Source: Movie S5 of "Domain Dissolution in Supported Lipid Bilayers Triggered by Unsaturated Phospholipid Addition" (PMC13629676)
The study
The authors burst giant vesicles on glass to make flat supported lipid bilayer patches, add liposomes of chosen composition, and film what this does to the patch and its lipid phases. No cells are filmed; everything is synthetic lipid.

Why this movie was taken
It is one of a set in which the liposome composition is varied. The patch is 2:2:1 DOPC/DPPC/cholesterol, which starts with coexisting liquid-ordered (Lo) and liquid-disordered (Ld) phases. The added liposomes (0.1 mg/mL) are 4:1 DOPC/cholesterol: same cholesterol fraction as the patch (20 mol %), but no DPPC. Left panel (TRITC, red): TR-DHPE, marking Ld. Middle (FITC, green): TF-Chol, marking Lo. Right: overlay. The dyes are in the patch; no dye is mentioned for the liposomes. Fluorescence microscopy, 100× objective. The printed clock runs from 0 to 20 min, about 4 s per distinct frame (worked out from the frame count). The exact moment of liposome addition is not stated. Scale bar 5 µm.

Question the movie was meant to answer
What happens, if anything, to the patch and to its Lo and Ld phases over time when these liposomes are added?

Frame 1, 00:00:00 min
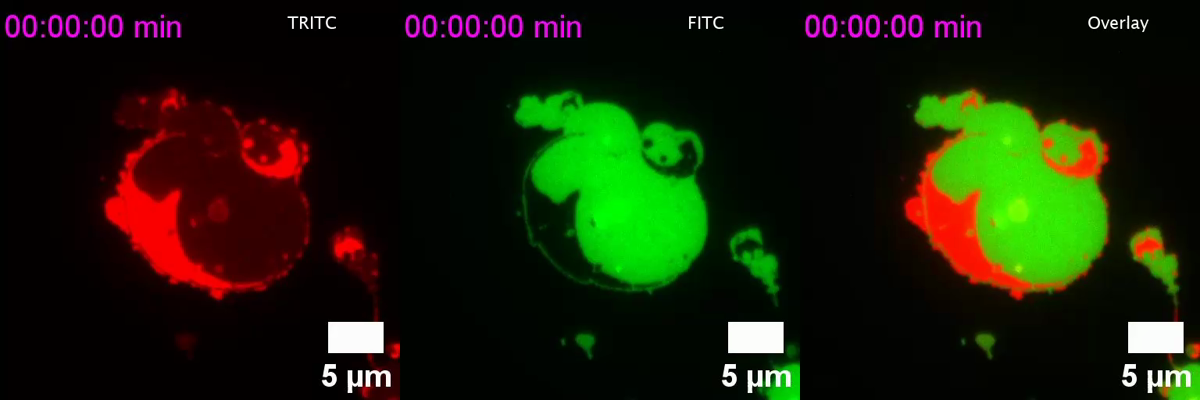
The system is a synthetic flat bilayer, about 18 µm across, left on glass by a burst giant vesicle. Saturated DPPC packs tightly with cholesterol into the Lo phase, while kinked, unsaturated DOPC forms the looser Ld phase. Lipids diffuse within each phase, and line tension favours short, smooth boundaries, though friction with the glass can hold domains in irregular shapes.

The added DOPC/cholesterol liposomes carry the patch's own cholesterol fraction but no DPPC. If they fuse or exchange lipids with it, they should dilute DPPC, favouring Ld, and fusion would also add area. If they stay apart, neither should happen.

Here the phases are clearly separated. TF-Chol fills a broad, lobed Lo domain that excludes most TR-DHPE, which concentrates in an Ld crescent along one flank. A small adjoining patch has its own Ld arc and round Ld islands, so Ld is the minority phase in both. TR-DHPE also lines much of the perimeter in a thin, knobbly rim. Ld lipid may favour the exposed edge, or liposomes may already have begun adding material there; the addition time is unknown, so this may not be an untouched baseline. Spots on the Lo domain bright in both dyes are probably attached vesicles or extra membrane.

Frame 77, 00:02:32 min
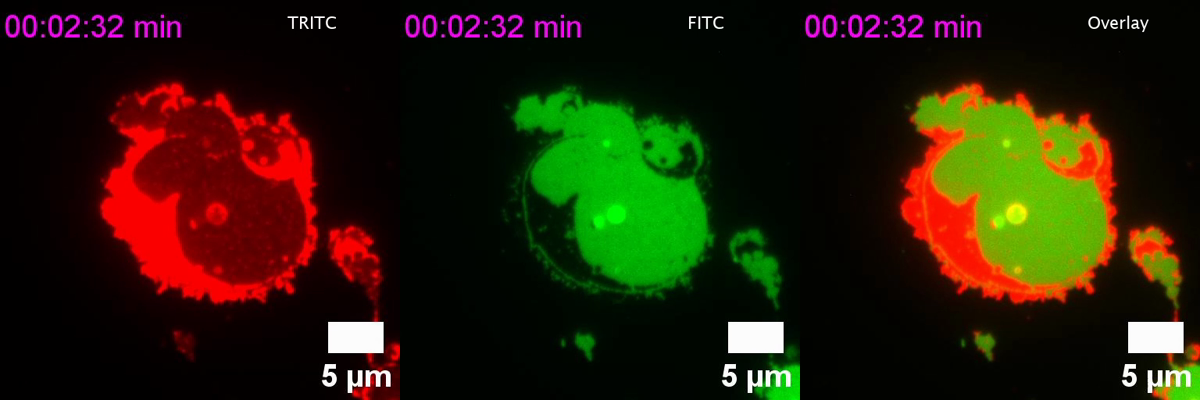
The patch is growing outward from its edge, and the new membrane is mostly Ld. Within the first minute the TR-DHPE-lined rim thickens and sprouts blunt fingers around most of the perimeter; by 2:32 the front has typically advanced about 0.7 µm, fingertips about 1.2 µm, and the covered area is up by roughly a fifth. A thin TF-Chol line stays at the Ld crescent's original edge, with new Ld membrane and a few TF-Chol specks beyond it, so this is added area and not just brightening. Unlabelled DOPC/cholesterol liposomes are probably fusing at the exposed edge, where lipid packing is poorest, and patch dye diffuses into the added bilayer. Patchy fusion or pinning to glass could make the front ragged. The time-zero knobs were therefore probably early growth.

The large Lo domain keeps its outline, so DPPC there is not yet visibly diluted. Fine TR-DHPE specks appear across it, mostly where TF-Chol dips, so they are more likely tiny Ld spots within the membrane than docked liposomes. On this domain TF-Chol dims by about a fifth while TR-DHPE roughly doubles. A small unconnected fragment also brightens in TR-DHPE, so dye spreading along the bilayer cannot be the only cause; dequenching, transfer through solution or display scaling may contribute, and intensity alone does not measure lipid uptake.

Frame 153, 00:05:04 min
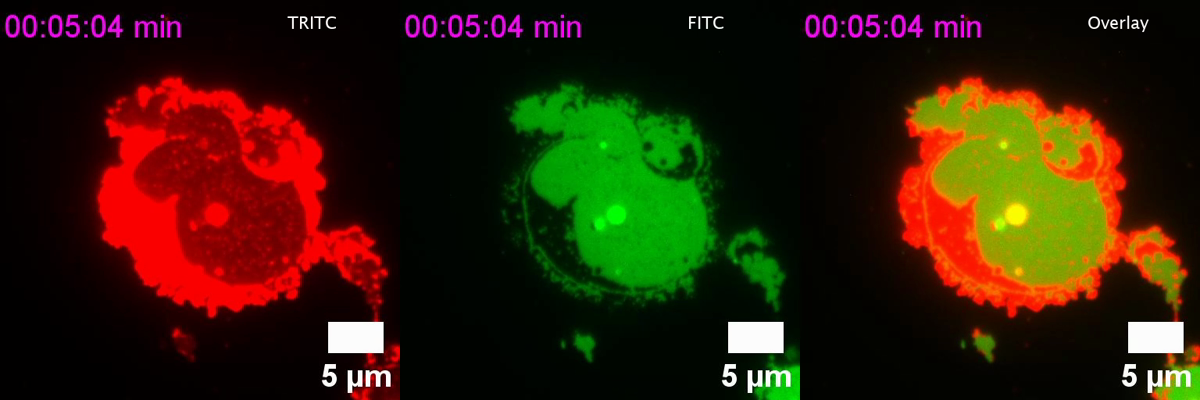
The patch keeps growing by adding Ld membrane at its edge, as fast as before, and the added bilayer is becoming more continuous. The TR-DHPE-rich fingers widen and merge into rounded lobes, typically advancing about another 0.7 µm, while the Ld rim meets that of the neighbouring fragment by about 3:20 and the contact then broadens. Continued liposome fusion probably supplies the lipid, and line tension favours closing the narrow gaps because that shortens the exposed edge.

The large Lo domain keeps its broad outline. Lipid is therefore arriving faster at the rim than it dissolves DPPC-rich membrane, though slower exchange remains possible. TR-DHPE specks on this domain roughly double in number, still matching dips in TF-Chol, and the disc on it fills from a ring to a nearly uniform spot, suggesting dye or Ld lipid entering extra membrane there; display saturation may exaggerate this.

The TF-Chol line at the crescent's old edge stays unbroken, and TF-Chol specks are scattered in the membrane beyond it. Because they lie outside the starting patch, they are not Lo left behind in place. They may be small Lo domains forming in the new membrane, with DPPC drawn from the older patch, or attached vesicles.

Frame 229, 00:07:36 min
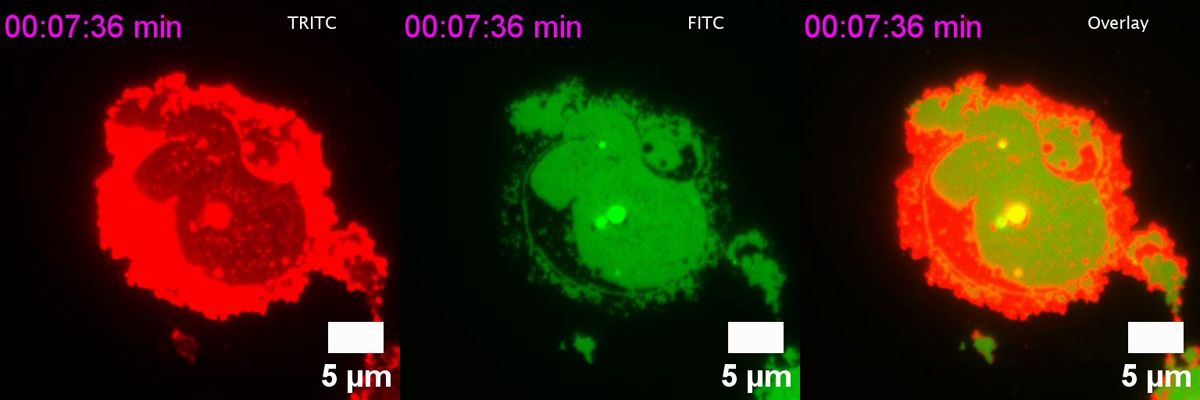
The patch keeps adding Ld membrane at its rim, but more slowly: the front typically gains about 0.4 µm, against about 0.7 µm in each earlier interval. TR-DHPE lobes widen and fill notches, and the bridge to the neighbouring fragment broadens. Fewer liposomes nearby or pinning to the glass could explain the slowing.

The disc on the Lo domain now does something similar: from about 6:20 an uneven TR-DHPE collar becomes clear around it, while its TF-Chol core barely changes size. By 7:36 a narrow slit beside the disc is bright in TR-DHPE and darker in TF-Chol. If the disc is extra membrane with an exposed edge, liposomes may be fusing there too; local conversion of the Lo beneath is the alternative.

The main Lo domain is not retreating elsewhere, and the smaller fragment's Ld islands hold. Small TF-Chol-rich patches even fringe the Lo border inside the Ld crescent and extend into it, so DPPC-rich membrane is slowly spreading there, and the border is probably becoming ragged because pinning outweighs line tension. The TF-Chol line at the crescent's old edge persists; probably it is a DPPC-rich strip embedded in newer membrane.

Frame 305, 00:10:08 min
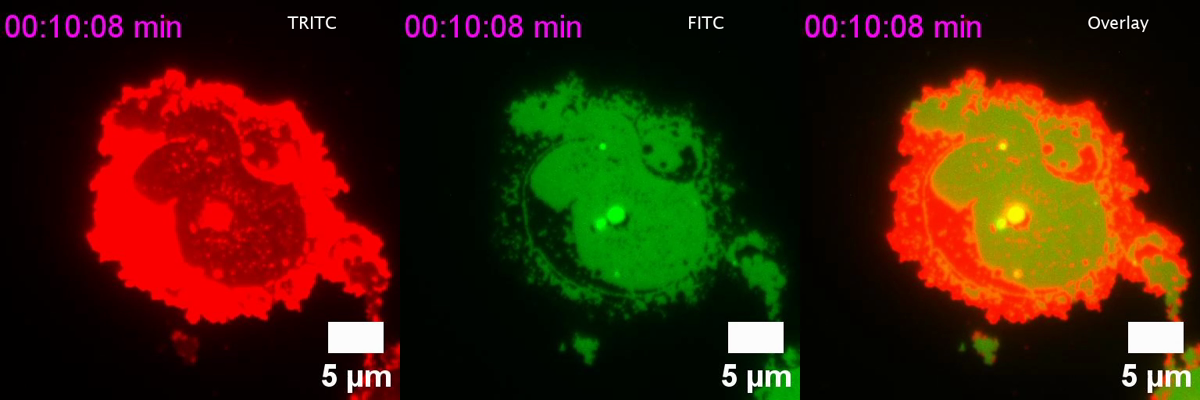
The patch keeps adding Ld membrane at its edge, still slowly, with a typical gain of about 0.4 µm. Growth is uneven: a narrow notch beside the smaller fragment closes early, whereas between about 9:20 and 9:44 one TR-DHPE finger on the flank near the neighbouring fragment jumps out by roughly 1 µm, then stays. Such a step would fit several liposomes merging at one spot, or the edge slipping past a pinning site; the movie cannot separate these.

The main Lo domain, the smaller fragment's Ld islands and the TF-Chol line all persist, so ten minutes of exposure has not visibly dissolved the DPPC-rich phase in bulk. On the contrary, TF-Chol-rich patches keep spreading along the Lo border into the crescent, and others dot the new rim, so both phases now occupy the added membrane. Many TR-DHPE specks on the Lo domain keep their places, so they are probably pinned.

The disc's collar widens on one side into a crescent of about 1 µm² where TF-Chol is clearly darker, several times larger than at 7:36. An overlying bilayer should not hide TF-Chol below, so this tips my earlier preference towards local replacement of Lo by Ld, though glare from the disc makes this tentative.

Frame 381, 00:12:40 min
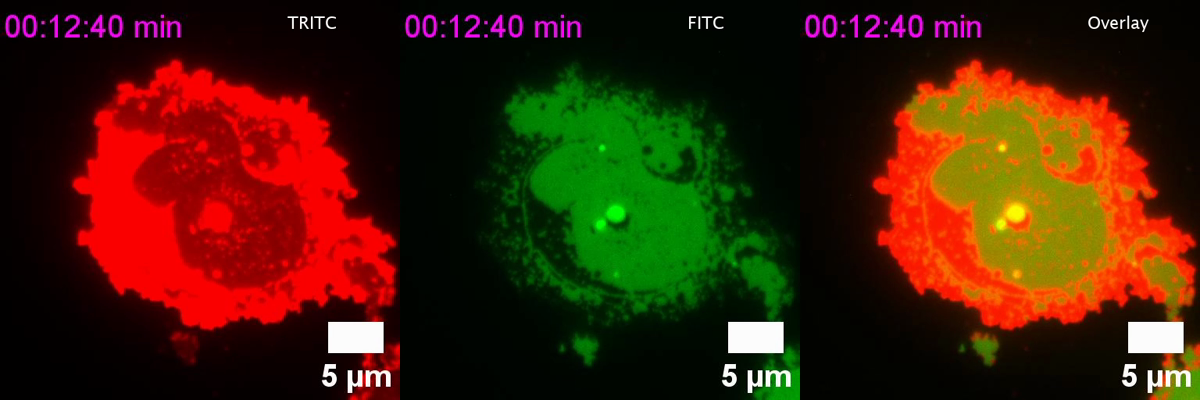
The patch keeps gaining Ld-rich membrane, mostly in local bursts, and its area grows somewhat faster than in the previous interval. A TR-DHPE finger shoots out beside the smaller fragment by 10:32, the flank finger near the neighbouring fragment lengthens by roughly 0.7 µm by about 11:24 and then holds, and a lobe beyond the Ld crescent later gains about 1 µm. This continued growth weakens my suggestion that liposomes were running short. Line tension should smooth these protrusions, so patchy fusion and pinning to the glass probably keep the front ragged.

The neighbouring fragment also extends its own Ld rim, and the cleft between the two fills from its inner end outward, broadening their bridge. Narrow clefts may close readily because little lipid is needed to remove two exposed edges.

The smaller fragment's Ld islands and the TF-Chol line persist, and bulk Lo is not consumed: its ragged border still edges into the crescent, and TF-Chol-rich patches enlarge in the rim, including one at the base of the flank finger. The exception is beside the disc, where the TF-Chol-poor crescent nearly doubles to about 1.7 µm² and darkens further, so local replacement of Lo by Ld probably continues there.

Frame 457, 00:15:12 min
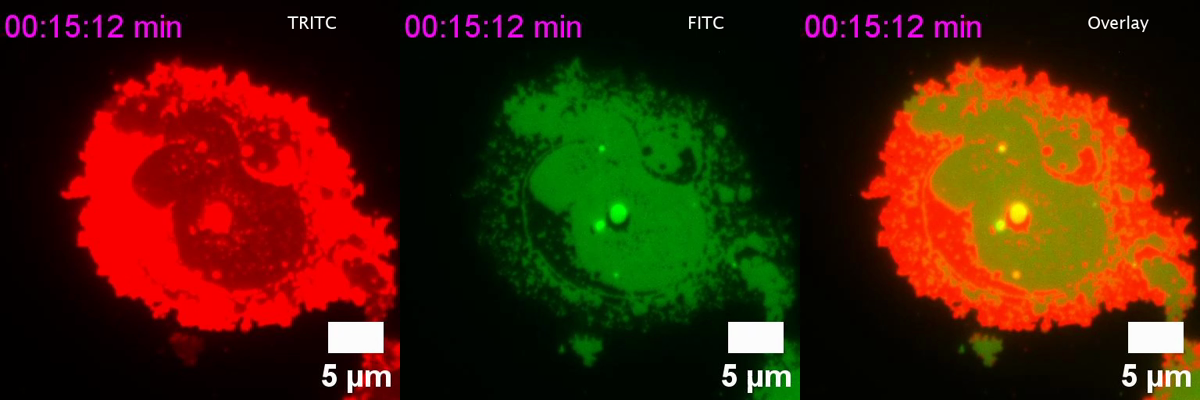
The patch keeps adding membrane at its edge, again in uneven steps. Beyond the Ld crescent, one blunt TR-DHPE lobe stretches by roughly 1 µm into a thin, pointed finger between about 13:28 and 14:24, then holds, while the notches on either side partly fill. Local liposome fusion probably supplies this lipid. A thin finger is costly in edge energy, so its survival suggests that adhesion or pinning to the glass holds it. Near the smaller fragment, lobes also advance, and by 15:12 they nearly surround a small bare gap. At the far end of the main Lo domain, a TF-Chol-rich, TR-DHPE-poor tip now pokes out through the rim, so Lo-like membrane as well as Ld reaches the front.

The disc's TF-Chol-rich core shifts slightly and turns from round to oval by about 13:56 and stays so, while its collar barely spreads. It is probably deformable membrane, such as an attached vesicle, rearranging.

The Ld islands and TF-Chol line still hold, and bulk Lo is intact. TR-DHPE specks on it are now thinning out, so these tiny Ld spots are probably shrinking or draining into larger Ld areas; membrane gain still remains chiefly an edge process.

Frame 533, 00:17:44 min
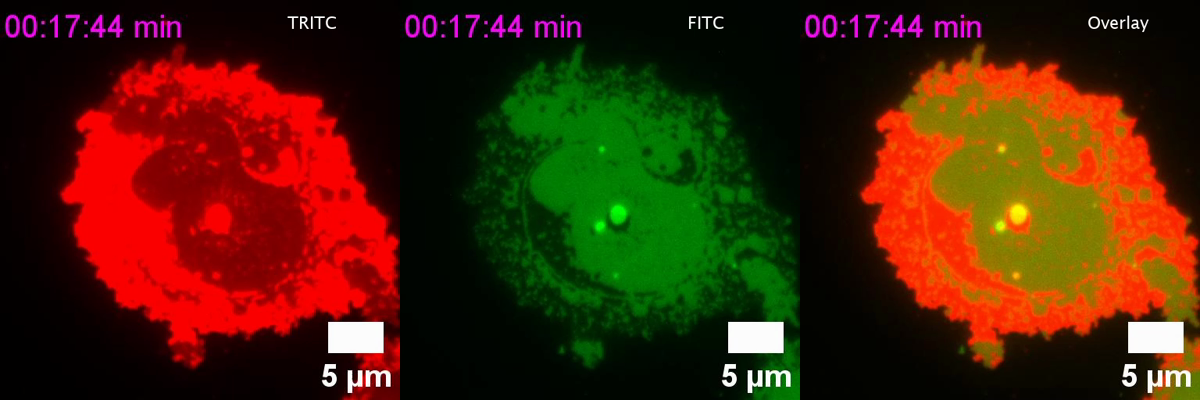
The growing patch now reaches and joins a small, previously separate TF-Chol-rich fragment just outside its edge. By 15:36 an Ld bridge spans the gap, and by 16:00 it is thicker. The fragment's TR-DHPE, steady for minutes beforehand, roughly doubles within half a minute of contact, while its TF-Chol drops by about a fifth within some ten seconds. Dye has probably diffused in through a continuous bilayer, with TF-Chol passing the other way; quenching of TF-Chol by incoming TR-DHPE could add to the drop. This supports the view that the rim is fluid, connected membrane rather than just docked liposomes.

At the far end of the main Lo domain, the TF-Chol-rich tip lengthens, and by about 16:56 a thin strand roughly 2 µm long projects beyond the rim. It carries little TR-DHPE, unlike the earlier Ld fingers, and its base runs back through the rim into the Lo lobe behind it. It is probably Lo-like lipid pushed or drawn outward through the Ld rim.

Elsewhere the front advances modestly, about 0.3 µm. The Ld islands and the TF-Chol-poor patch beside the disc hold, while the main Lo domain shows no loss and its TR-DHPE specks keep fading.

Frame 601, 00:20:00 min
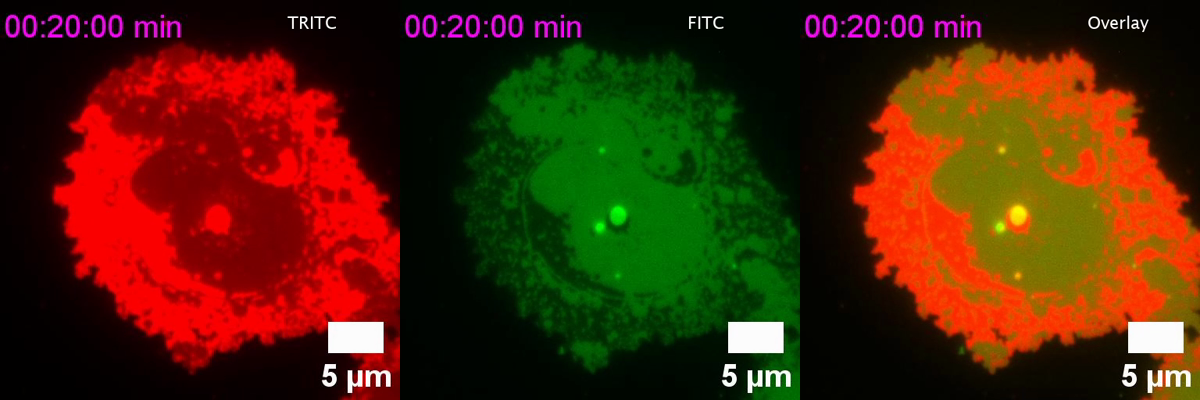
The patch is still growing at 20:00, and its outer membrane now looks clearly two-phase. By 18:32 a lobe roughly 2 µm across has burst out beyond the smaller fragment, enclosing a bare hole that shrinks little afterwards, so the glass probably pins its edges. The lobe appears dim in TR-DHPE and brightens over about half a minute, as expected if undyed lipid arrives first and patch dye then diffuses in. Elsewhere the rim typically gains about 0.4 µm, more where it fills in around the recently joined fragment.

The thin TF-Chol strand broadens into a TF-Chol-rich, TR-DHPE-poor lobe, which favours Lo-like membrane spreading on glass. Many TF-Chol patches in the rim match gaps in TR-DHPE, so many are probably small Lo domains. The liposomes lack DPPC, so it presumably came from the patch or nearby fragments, by flow or exchange.

Bulk Lo has not dissolved: its ragged border has pushed into the Ld crescent, it merges with Lo-like patches on the rim side, and few TR-DHPE specks remain on it. The Ld islands hold, but the TF-Chol-poor patch beside the disc shrinks somewhat. The crescent's TF-Chol has risen while that of Lo has fallen, so the two phases may be growing more alike, although changing quenching could contribute.

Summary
The patch is a fluid bilayer on glass with packed, DPPC-rich Lo (TF-Chol) and looser, DOPC-rich Ld (TR-DHPE). DOPC/cholesterol liposomes probably fuse at its exposed edge, and patch dye then diffuses into the added membrane.

From 0:00 to 5:04 the front advances about 0.7 µm per 2.5 min as TR-DHPE-rich fingers sprout, widen and merge, and the rim touches a neighbouring fragment. Growth then becomes slower and patchier, with local jumps around 9:20–9:44, 10:32 and 13:28–14:24, and glass pinning probably keeps the front ragged. A separate fragment joins and exchanges dye at about 15:24–16:00, and by 18:32 a new lobe encloses a bare hole. By 20:00 the front has advanced roughly 3–5 µm on free flanks, and the footprint in view, including joined fragments, has grown about 2.4-fold.

The main Lo domain persists and its border pushes raggedly into the Ld crescent. Tiny Ld specks on it multiply until about 8 min, then mostly fade. TF-Chol-rich patches accumulate in the rim, so the new membrane is Ld-dominated early but visibly two-phase later.

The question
Partly answered. The patch clearly expands, mostly at its edge (0:00 against 5:04, 10:08 and 20:00), and Lo and Ld still coexist after 20 minutes. The added liposomes do not abolish phase separation or visibly dissolve the main Lo domain. Ld gains area first; later, TF-Chol-rich areas also spread. By TF-Chol level, Lo-like membrane grows from about 200 to 350 µm² but falls from roughly 70% to 50% of the footprint. The phases' TF-Chol contrast also falls strongly, so Lo-like membrane need not keep its starting composition.

In the companion movie with DOPC liposomes, the bilayer fills the field in under 3 min and the contrast between phases is gone by about 7 min. With liposomes matching the patch, the field fills in about 4 min and the phases stay visible, though faint, to 20 min. Growth here is much slower, so the smaller lipid dose, and not only its cholesterol, could explain why Lo survives.

The movie does not prove fusion, because the liposomes carry no mentioned dye. The addition time is unknown, TF-Chol dims on Lo, and TR-DHPE is saturated in Ld and brightens even in an unconnected fragment. A liposome-free control is still needed.

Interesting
1. Lo-like area rises although the liposomes lack DPPC. If all the new area were liposome lipid, overall DPPC would fall from 40 to roughly 17 mol %, so Lo should shrink. Neighbouring fragments may supply DPPC, or Lo-like patches may be poorer in it. I am moderately sure the rim patches are Lo. Tests: a labelled saturated lipid, FRAP, and warming to see whether they melt reversibly.

2. The TF-Chol line at the Ld crescent's original edge survives as new membrane surrounds it, sharpest around 5–10 min and fainter against its mottled surroundings by 20:00. It may be a thin Lo strip pinned to glass, since line tension should otherwise break or round it. I am fairly sure it persists, less sure why. Tests: AFM for height, and a softer or polymer-cushioned support.

3. The smaller fragment's Lo may join the main Lo domain. The upper part of the TR-DHPE seam between them thins early, mostly before 10 min, and is faint and interrupted by 20:00, while the fragment's Ld arc and islands remain. Lo domains may coalesce where the seam breaks. I have low to moderate confidence, because contrast falls. Test: bleach one domain and watch for recovery from the other.

